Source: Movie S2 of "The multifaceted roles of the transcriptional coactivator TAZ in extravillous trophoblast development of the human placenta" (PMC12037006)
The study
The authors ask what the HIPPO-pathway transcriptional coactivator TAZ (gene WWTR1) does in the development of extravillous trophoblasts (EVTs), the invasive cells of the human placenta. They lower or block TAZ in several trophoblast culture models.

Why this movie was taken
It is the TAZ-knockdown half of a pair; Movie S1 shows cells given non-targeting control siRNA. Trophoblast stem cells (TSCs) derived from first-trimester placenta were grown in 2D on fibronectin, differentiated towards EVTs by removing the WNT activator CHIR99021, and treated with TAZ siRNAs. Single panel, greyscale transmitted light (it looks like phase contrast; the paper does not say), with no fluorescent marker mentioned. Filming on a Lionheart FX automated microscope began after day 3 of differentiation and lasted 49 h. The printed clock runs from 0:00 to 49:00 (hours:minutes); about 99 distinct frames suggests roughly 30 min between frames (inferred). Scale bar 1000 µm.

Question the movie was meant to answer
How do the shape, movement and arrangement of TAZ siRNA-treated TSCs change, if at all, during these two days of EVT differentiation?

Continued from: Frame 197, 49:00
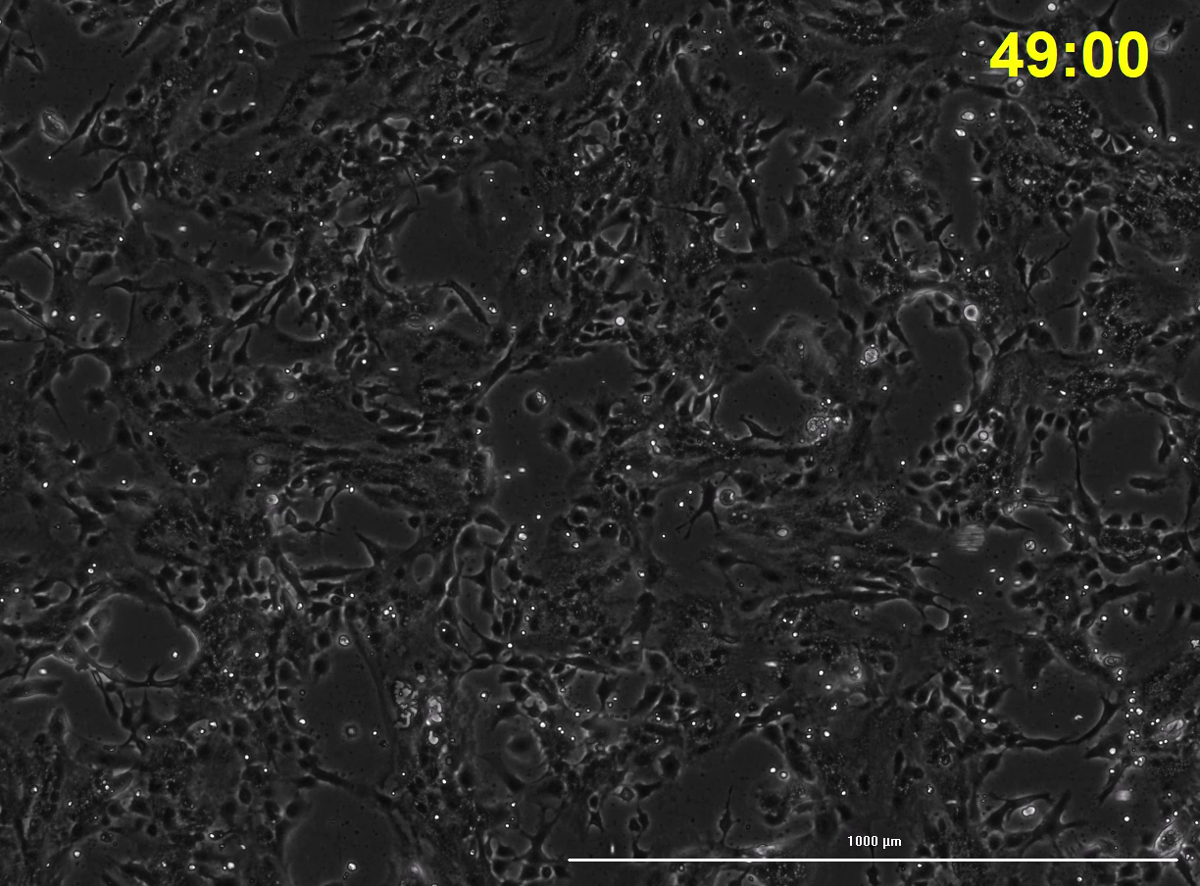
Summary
Trophoblast shape here reflects a contest between cell–cell junctions, matrix adhesions and actomyosin pull, with WNT withdrawal pushing TSCs toward EVT fate. At 0:00, TAZ siRNA-treated cells are mostly compact, in small islands and short chains, like the control. From 1:30 a minority elongate, and by 10:30–18:30 cells gather into strands and a branching cord; gaps widen until bare matrix is nearly a quarter of the field (about 18:00–26:00). Then the course turns. From about 20:00, and clearly by 25:30, clumps and cells flatten into thin, granular sheets with many dark, nucleus-like bodies and few visible borders. Cords still form (29:30–34:30) and break (36:30–40:30), but the sheets spread, and bare matrix falls to about 14% at 49:00, in rounded gaps. One cell divides (30:30–33:00). One flat, apparently multinucleate sheet collapses and blebs at 11:30–12:00, and another cell fragments at about 40:30, both probably by apoptosis. Some clumps detach; others spread.

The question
The movie shows that treated cells do change: compact islands (0:00) become strands (10:30–18:30), then a mixture of cords, sheets and islands (25:30–49:00). Movement is mainly local regrouping, without sustained dispersal of single cells. Movie S1 supplies the comparison. Control cells start equally compact, but become more uniformly spindle-shaped from about 25:30, keep opening gaps (about 15% bare at 0:00, 30% at 49:00) and end as separate spindles and starbursts. Smooth, low-contrast sheet rises from about 2% to 14% of the field after TAZ siRNA, but stays at 2–4% in control. Patterns two hours apart also change less after TAZ siRNA, especially late. TAZ loss therefore goes with incomplete spindle conversion, weaker retraction and less rearrangement, not with a block of elongation. This fits reports linking WWTR1 to EVT differentiation (reviewed in PMC13641821). It is one field of each, so replicates, cell tracking, TAZ measurement and HLA-G staining are still needed.

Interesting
1. The flat sheets may be fused. Several hold many nucleus-like bodies without borders, and some grow out of clumps (10:30, 25:30, 40:30). In 3D TSC cultures, low YAP1/TAZ–TEAD activity may favour syncytium formation (PMC13641821), so lost TAZ could divert cells from EVT to syncytial fate. Confidence is moderate that the sheets expand more than in control, low that they are syncytial: very flat or stressed cells would look similar, and granular patches also occur in control. Test by mixing two differently labelled populations, and staining for E-cadherin, nuclei and syndecan-1.

2. Gap size separates the two conditions better than gap shape. Rounded gaps with smooth, concave borders occur in both, so such borders are not specific to TAZ loss, but control gaps keep growing while these shrink. TAZ-depleted cells may pull less strongly, or simply flatten more. Low confidence in the cause. Test with traction microscopy or laser cutting in both conditions.

3. The death at 12:00 removes a whole sheet of at least five dark ovals within 30 min, as expected if they shared one cytoplasm, and its vesicles stay uncleared to 49:00. Confidence is good in the sequence, low in its cause; it is one example. Test with a membrane or nuclear label, a caspase reporter and annexin V, with and without TAZ siRNA.

